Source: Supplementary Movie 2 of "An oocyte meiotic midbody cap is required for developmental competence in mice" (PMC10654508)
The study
The authors examine the midbody, a transient structure that forms between dividing cells, in mouse oocytes. They use fixed and live imaging, drugs and laser ablation to study its form and function during meiosis I, an unequal division that yields a large egg and a small polar body.

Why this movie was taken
It is part of the basic description of the meiotic midbody and its fate. One oocyte from a CF-1 mouse, with no drug treatment described, was injected with cRNAs for two markers: MKLP1-mCherry (magenta), a kinesin-like protein used as the midbody marker, and GAP43-GFP (gray), which marks the membrane. Live confocal imaging, single panel, one time point every 20 min, 15 optical sections through the oocyte; whether frames are projections or single planes is not stated. The printed clock (hours:minutes) runs from -01:40 to 04:00, with 00:00 at Anaphase I onset. Scale bar 10 µm.

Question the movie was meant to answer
Where is MKLP1 relative to the cell membrane over the course of meiosis I division, and does this change with time?

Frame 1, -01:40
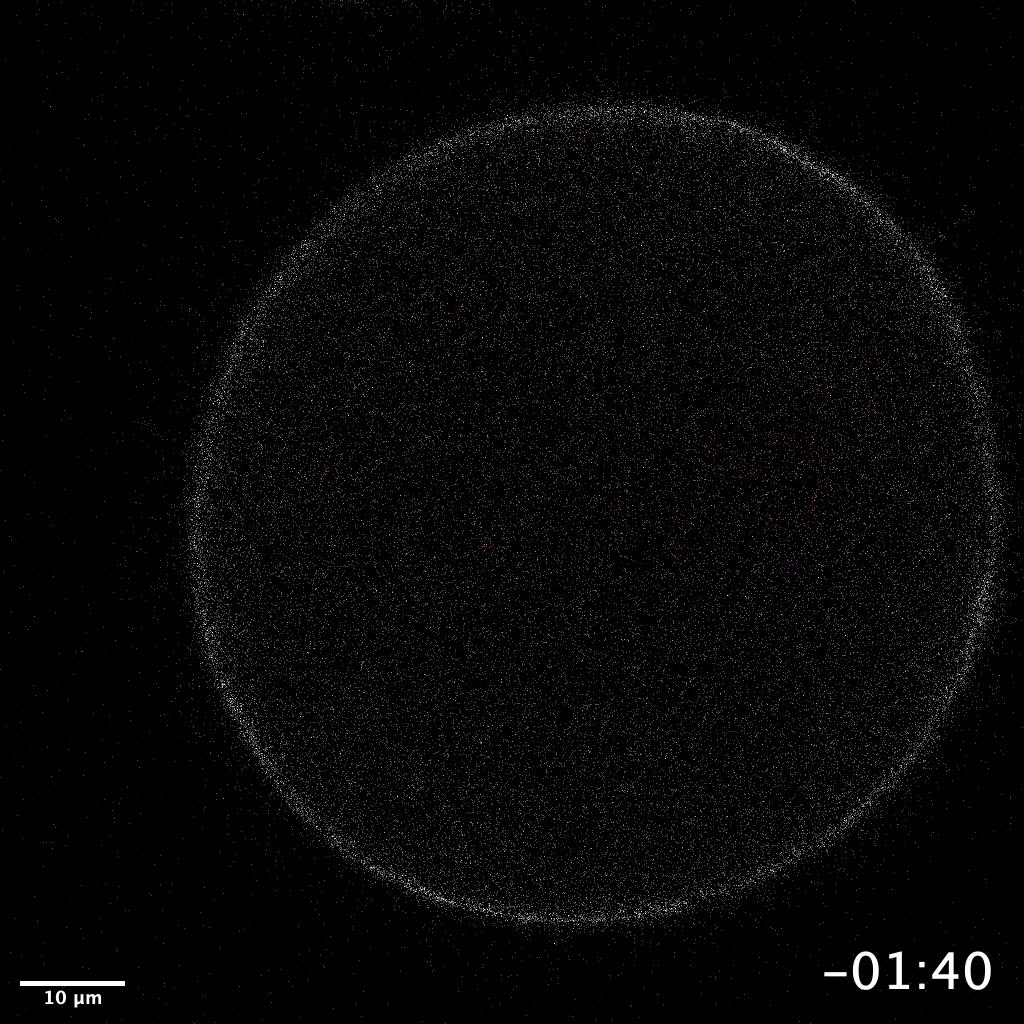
The mouse oocyte is approaching the end of meiosis I, when it must separate its homologous chromosomes and discard one set in a tiny polar body while keeping nearly all its cytoplasm. From other work, the spindle assembles without centrioles and moves to the actin-rich cortex. After anaphase, antiparallel microtubules bundle between the separating chromosomes, and a contractile ring cuts between egg and polar body. MKLP1, the kinesin subunit of centralspindlin, crosslinks those bundles and helps direct RhoA-driven furrowing. As the furrow closes, the bundles are compacted into the midbody inside a narrow bridge. Here MKLP1-mCherry reports that structure, while GAP43-GFP, anchored in the membrane by its lipid tail, outlines the cell. Together they ask where the midbody sits relative to the membrane, and whether it stays there.

At 100 minutes before anaphase, the oocyte is still one undivided cell: GAP43 traces a smooth, nearly round membrane about 77 µm across, with no furrow or polar body bulge. MKLP1 forms no band or focus, as expected while high CDK1 activity restrains centralspindlin from bundling microtubules. It is not evenly spread, however: a very faint, elongated cloud, roughly 22 by 14 µm, lies off-centre with its middle about 20 µm beneath the nearest cortex. GAP43 shows no matching enrichment, so this is probably weak MKLP1 on or around the meiotic spindle, and the only hint of where that spindle is. The oocyte is probably in late prometaphase or metaphase I, but neither chromosomes nor microtubules are labelled.

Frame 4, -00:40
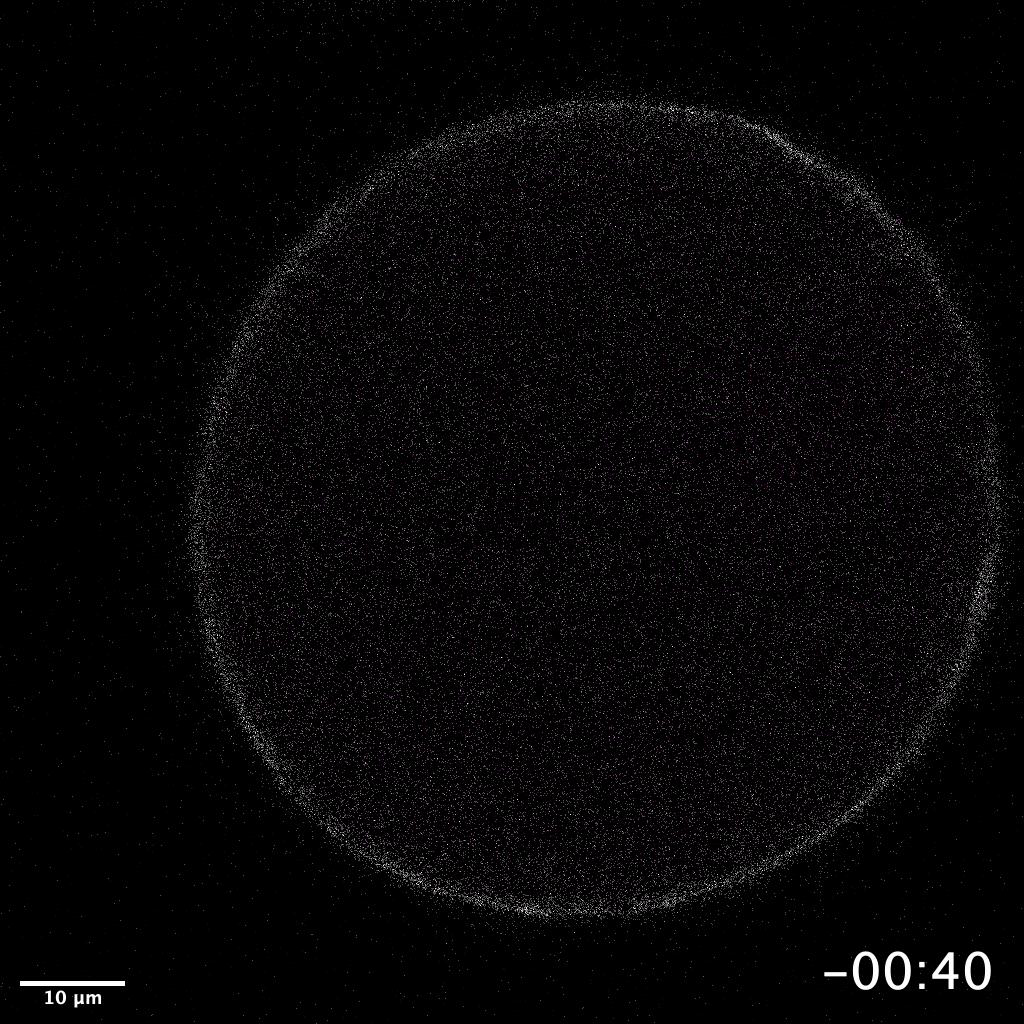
The oocyte remains in its pre-anaphase state through this hour: GAP43 still outlines one undivided cell of unchanged size, with no furrow or polar body bulge, and MKLP1 has not gathered into a distinct band or focus. Its faint elongated cloud persists at the same strength, and its middle has shifted about 5 µm, mostly sideways beneath the cortex and at most 2–3 µm closer to it. That would suit a spindle still adjusting its position, although the signal is too weak to give an exact path. The cortex and the MKLP1 pool are therefore still waiting for the anaphase trigger. In other work, that trigger is APC/C-driven destruction of securin and cyclin B1, which frees separase and lowers CDK1 activity. Cyclin B1 is probably already falling here, since its loss in mouse oocytes begins well before chromosomes separate (PMC6416240), but nothing in this movie reports it.

One short stretch of membrane looks slightly flattened and carries a stronger GAP43 signal than its neighbours. It might be a local change in cortical tension, or simply membrane seen edge-on or pressed against the zona pellucida. With the MKLP1 cloud well away from it, it cannot be called the future division site.

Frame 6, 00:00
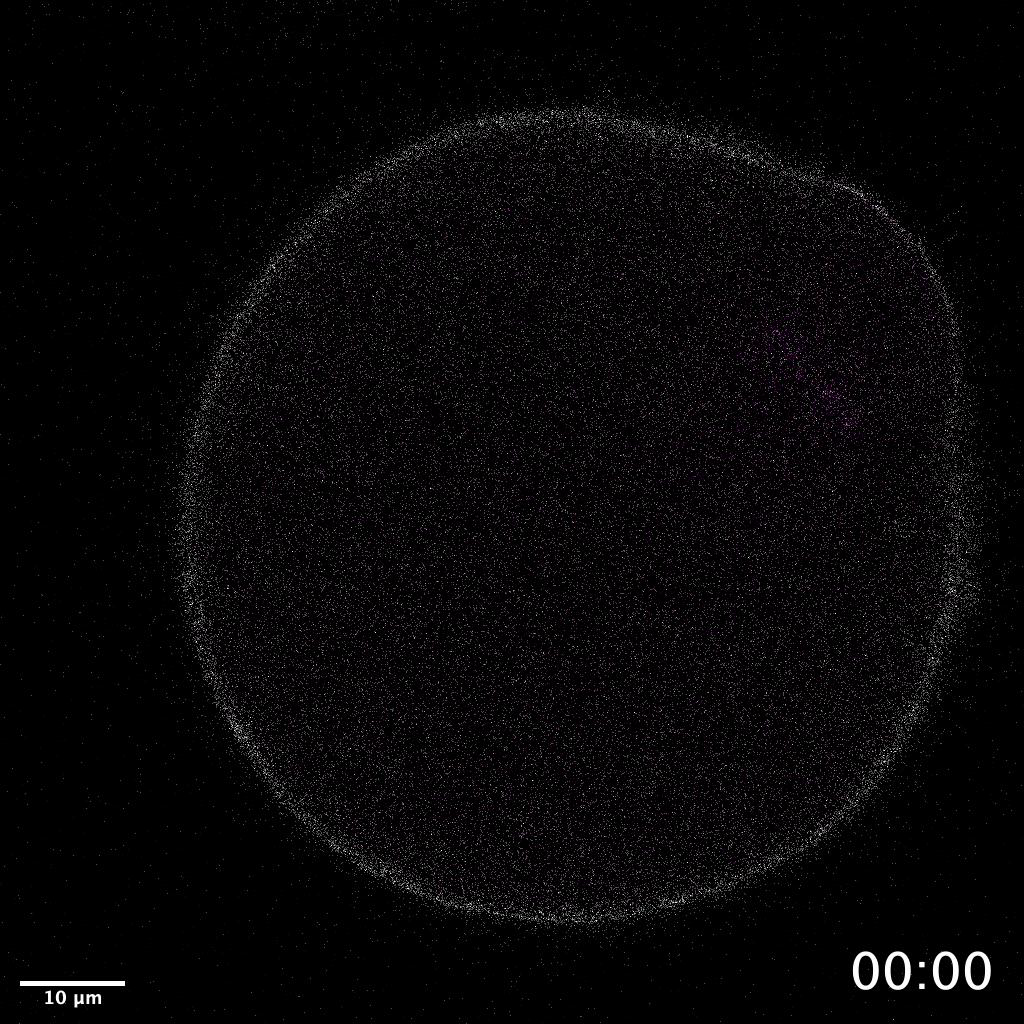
The oocyte has entered anaphase I and begun building a central spindle, while its cortex starts to shape the polar body. At -00:20 MKLP1 was still only a faint cloud, now displaced about 5 µm closer to the cortex where the polar body will form, and the membrane near that site carried a small dent. Within the last 20 minutes MKLP1 has gathered into a faint, patchy band about 14 µm long, lying roughly 15 µm beneath a bulging cap of membrane and parallel to it. This is the arrangement expected if centralspindlin is collecting on overlapping microtubule ends across a spindle that points toward the cortex. Falling CDK1 activity probably released it to do so; the separating chromosomes are not labelled.

GAP43 shows a shallow indentation at one margin of the bulge and flattening at the other, so the membrane is deforming but has not reached the MKLP1 band. In other mouse oocytes, anaphase drives the spindle into the cortex by actin polymerisation and makes it protrude (PMC6168559); that push and cortical actomyosin probably both contribute here. The flattened stretch I left open earlier now lies at the indented margin, so it may have been an early cortical response to the nearby spindle.

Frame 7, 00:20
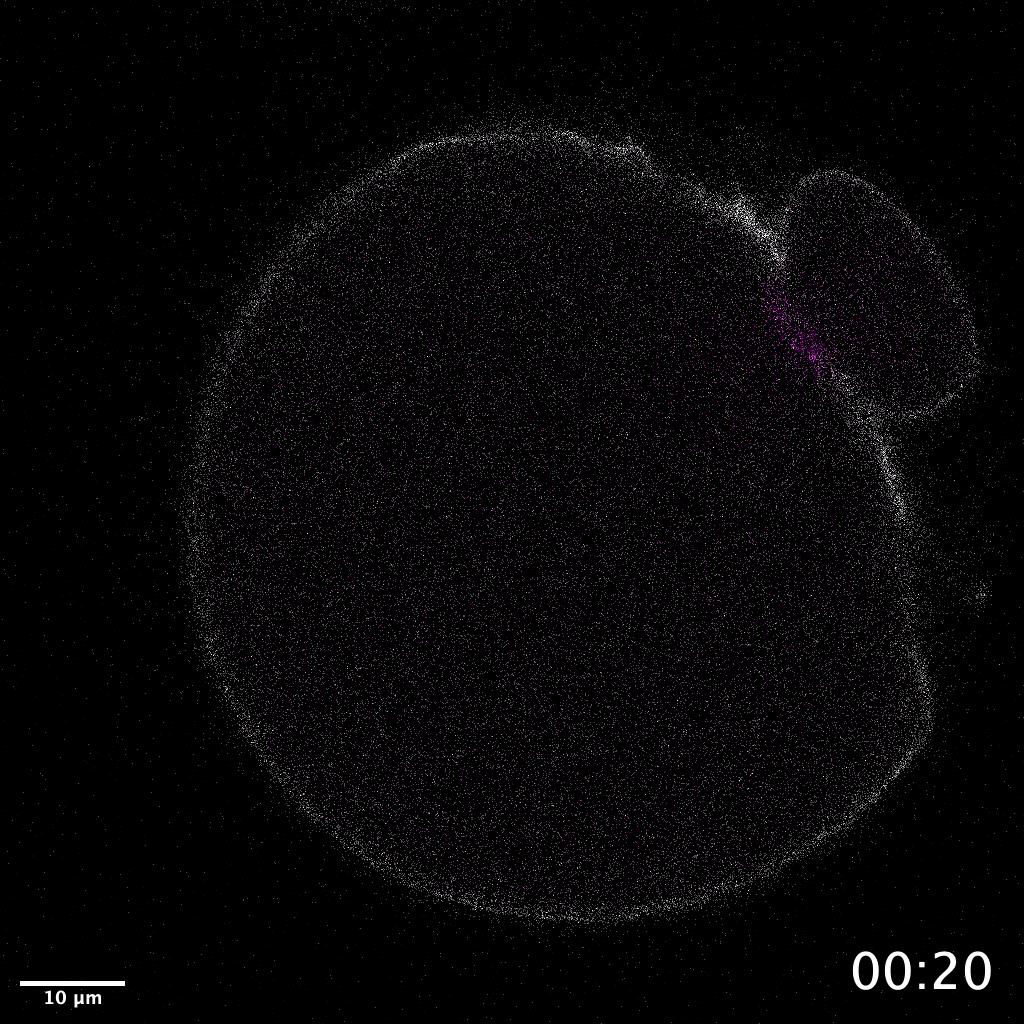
The oocyte is now in cytokinesis: within 20 minutes its furrow has cut in from both sides and shaped a polar body about 25 by 15 µm. The outermost membrane cap has hardly moved, while the flanking membrane has sunk inward to the level of the central spindle. Ingression, more than further outward bulging, therefore did most of the carving.

MKLP1 has become brighter and denser, and its band has shortened from about 14 to 10 µm. It now spans the gap between the two GAP43-marked furrow edges, so the bridge probably remains open. The closing actomyosin ring is probably squeezing microtubule bundles together while centralspindlin keeps accumulating and promoting RhoA activity at the nearby cortex. This is still a broad central-spindle band, not yet a compact midbody.

Egg membrane beside the furrow is ruffled and GAP43-rich, and the egg flank is flattened, with a shoulder farther away. Cortical contraction and membrane folding could explain this, though closely apposed membranes would also strengthen the signal.

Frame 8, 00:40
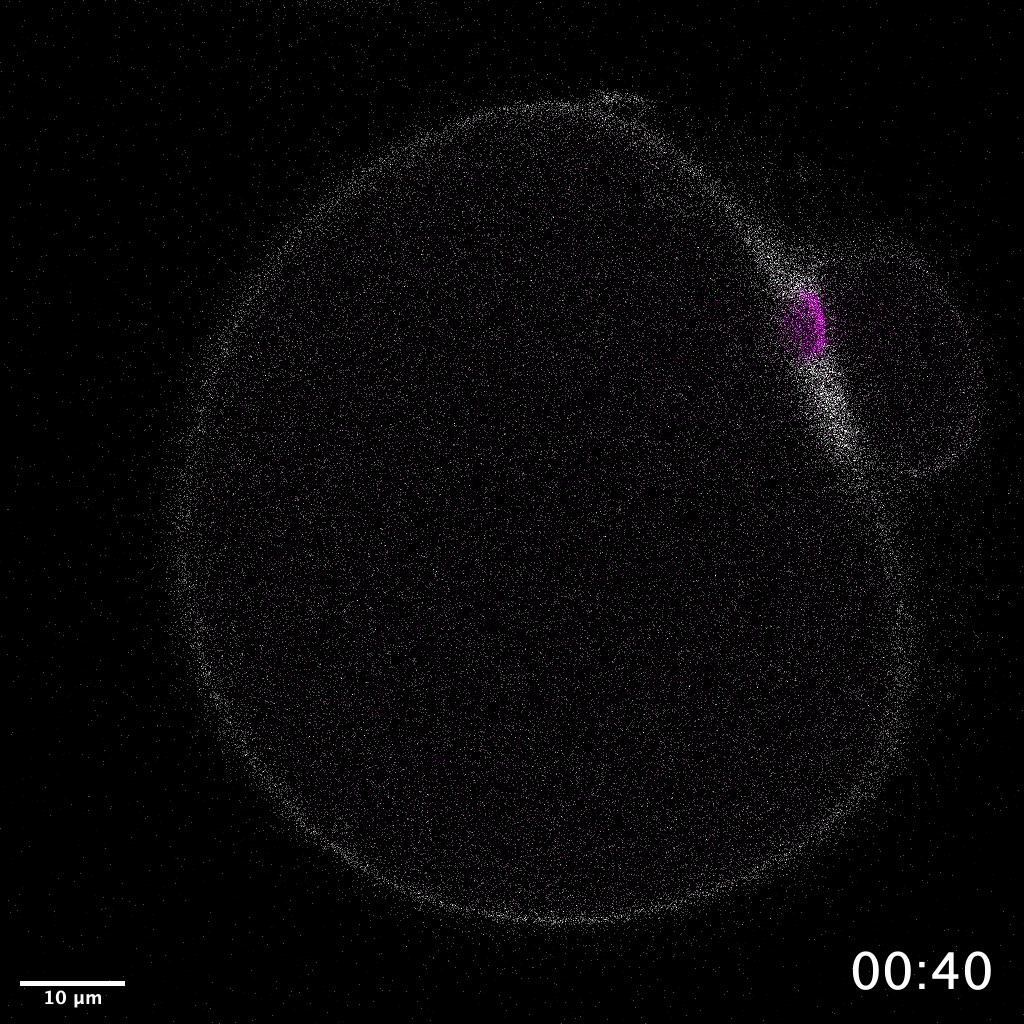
The oocyte is converting its broad central spindle into a midbody as the furrow closes around it. MKLP1 has shortened from about 10 to 6.5 µm and become much brighter, and it still fills the gap between the GAP43-marked membranes on either side. Ring constriction probably packed the microtubule bundles together while centralspindlin continued to cluster on them.

The midbody is also asymmetric: a bright, sharp MKLP1 edge bows toward the polar body, with a dimmer haze behind it on the egg side. Centralspindlin may be concentrating on one face of a curved disc or shell, though a tilted structure could look similar.

Strong GAP43 signal now lines the egg–polar body boundary, probably because two membranes lie pressed together there, supporting the apposition I suggested earlier. The ruffles nearest the furrow have straightened into a flat egg flank, leaving one small fold at its far end, and the distant egg shoulder has rounded off, so cortical tension is probably being redistributed. These frames do not show whether cytoplasm still passes through the bridge; abscission cannot be inferred.

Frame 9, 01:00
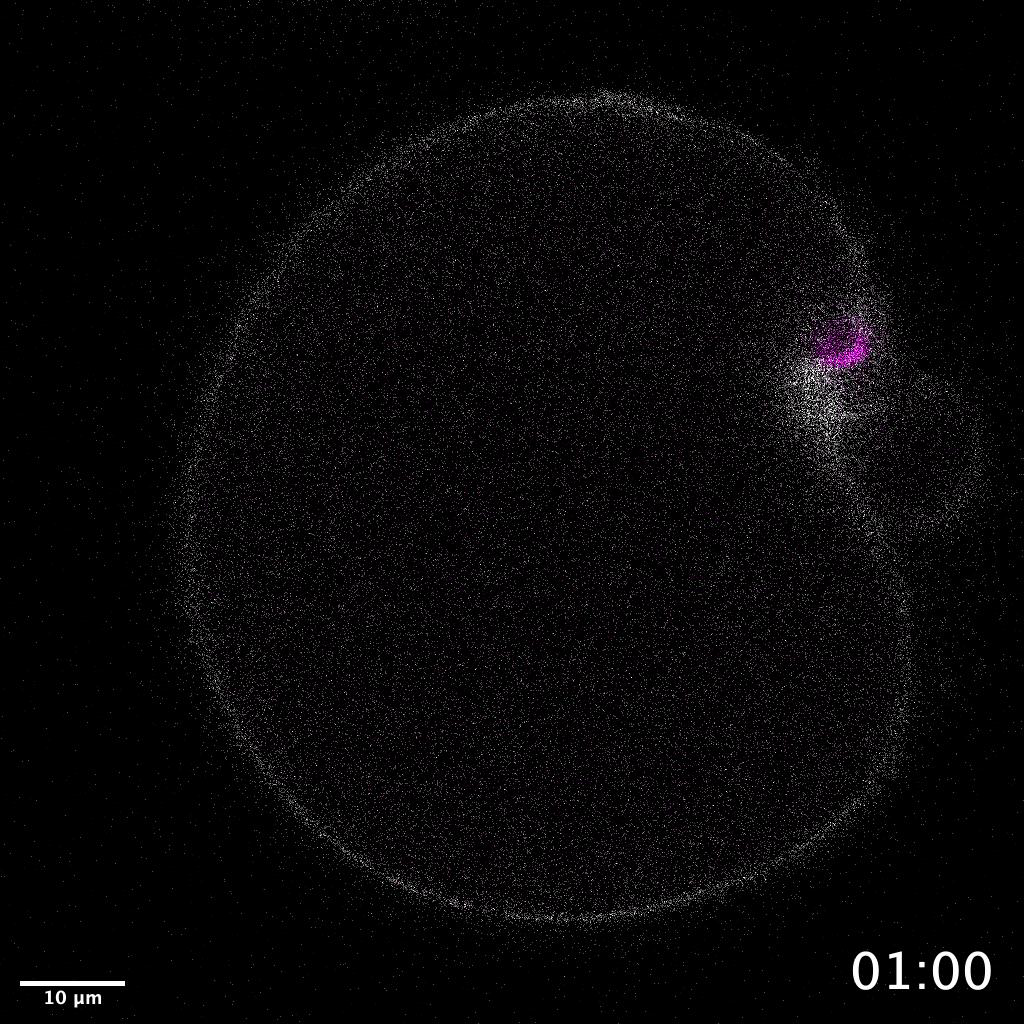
The bridge is still narrowing while the egg re-rounds beneath it, and the midbody is turning with the polar body. MKLP1 has tightened from about 6.5 to 5 µm across, a smaller step than before, so compaction is probably slowing as the ring nears full closure.

The egg flank above the midbody, flattened at 00:40, now bulges outward, while the polar body has slid about 8 µm along the egg surface. The opposite egg cortex has barely moved, so this is local reshaping rather than rotation of the whole oocyte. Recovering cortical tension, with the zona pellucida confining the polar body, could drive it.

The bright MKLP1 edge has swung to keep facing the polar body and is now a deeper crescent, with haze still on the egg side. This favours a real cup-like polarity over a chance tilt. Strong GAP43 now lies mainly beside the midbody, in a pocket between egg and polar body, probably folded or apposed membrane. The polar body's smaller profile may reflect reorientation, not volume loss.

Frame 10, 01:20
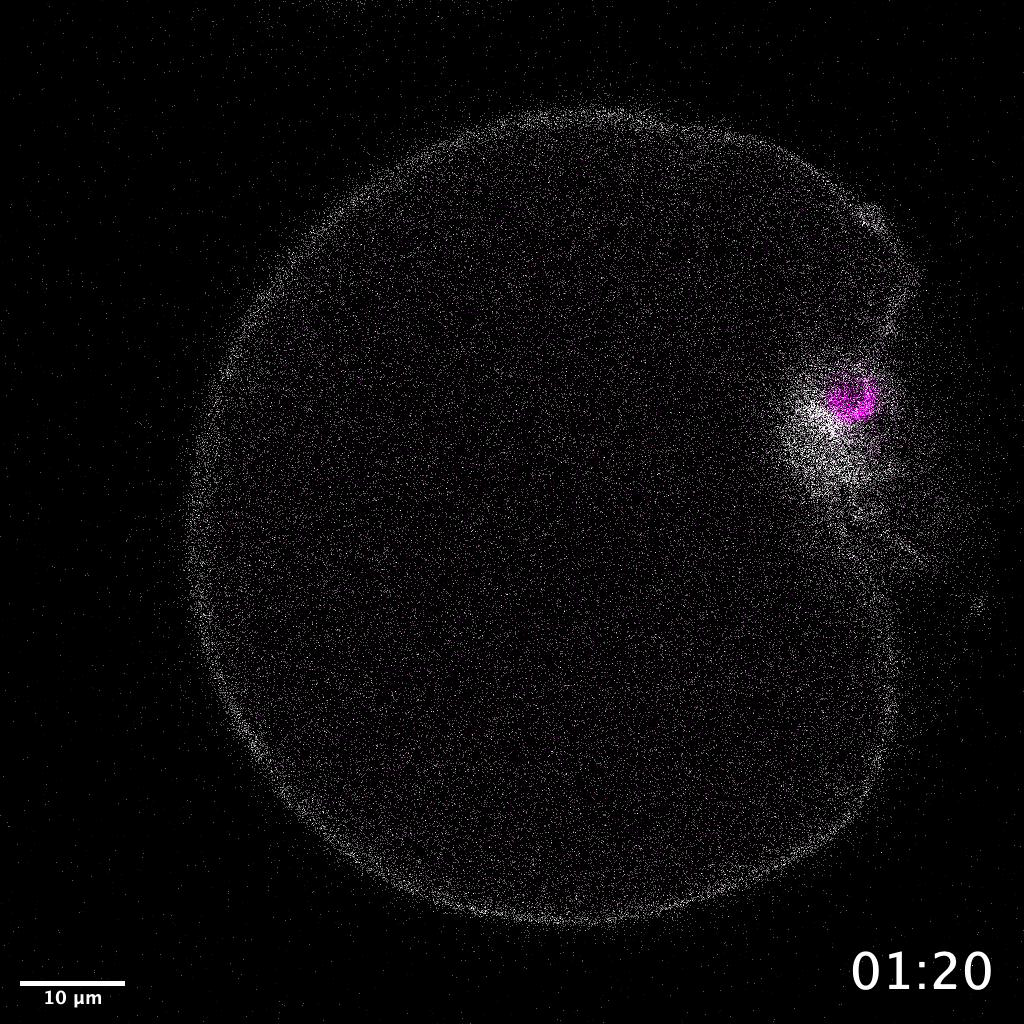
The midbody has nearly stopped compacting, while the membrane around it is still being remodelled. MKLP1 stays about 5 µm across but is rounder, with a bright rim cupped around a dimmer centre. Its thickest side still faces the polar body, so the polarity persists. The ring has probably come close to its minimum diameter, leaving a dense, stable microtubule bundle.

GAP43 has intensified and now wraps closely around MKLP1, most strongly along one side, as expected if folded membrane or vesicles gather at the bridge. Blur from membrane above or below could add to this halo, so it does not show that the bridge has sealed.

The midbody has moved another 5 µm or so along the egg surface and sits in a notch beneath an angular egg shoulder. My earlier "re-rounding" was therefore too simple: the cortex is still deforming unevenly, probably through local contractility. The polar body has lost its clear outline, most likely by tilting out of focus.

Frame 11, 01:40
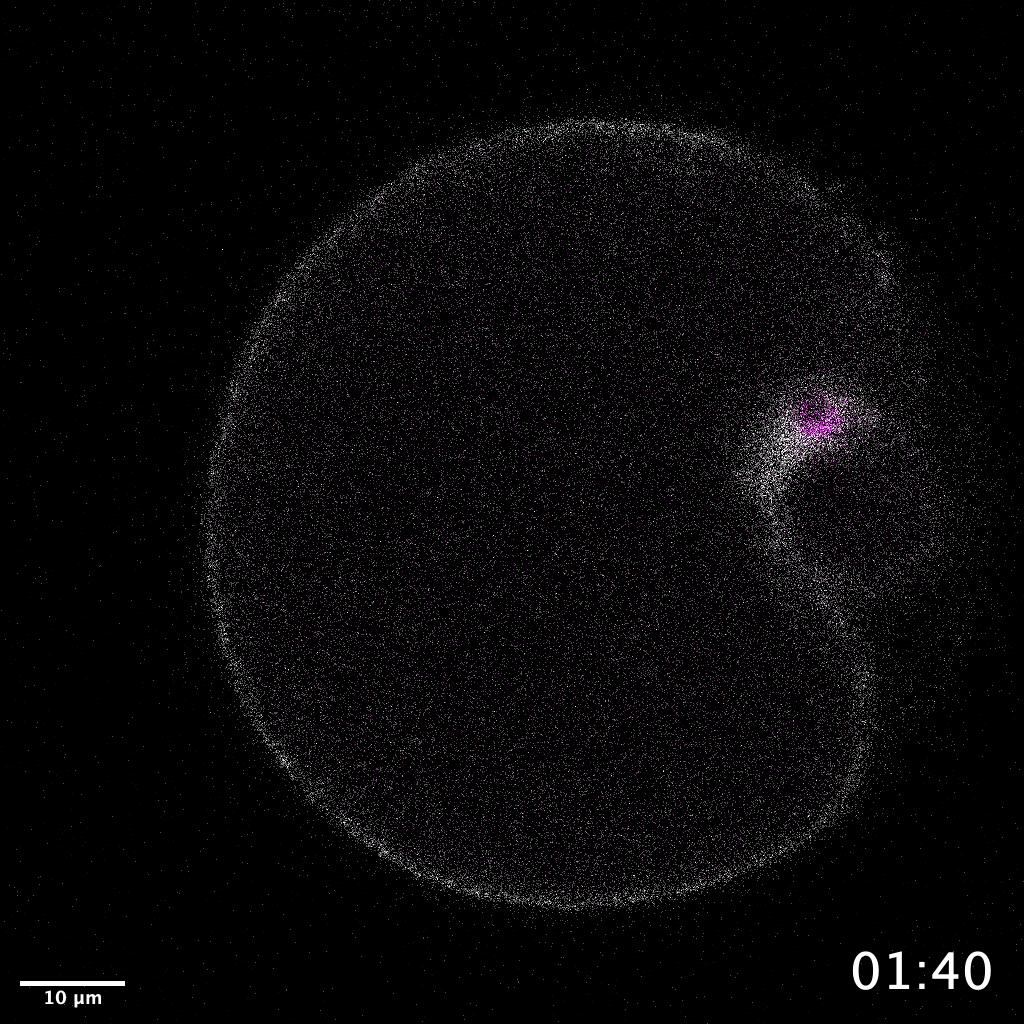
The midbody persists as a compact structure at the egg–polar body junction, while the egg surface folds into a pocket that holds the polar body. MKLP1 remains about 5 µm across, with its thickest side still facing the polar body, so compaction has plateaued and the cup-like polarity has outlasted another change in position. Its signal is dimmer; some centralspindlin may be leaving, but a focal shift could explain this, since the egg profile is also slightly smaller.

GAP43 has resolved from a diffuse halo into a strong curved seam running from the midbody along the pocket, probably apposed egg and polar body membranes seen more edge-on. It also flanks MKLP1 on its outer side. The polar body is visible again as a rounded profile about 15 µm across, supporting tilt rather than loss at 01:20.

The midbody has moved roughly 4 µm inward with the pocket, and the angular shoulder has softened. Local cortical remodelling, with the zona confining the polar body, could cause this. Abscission remains unresolved.

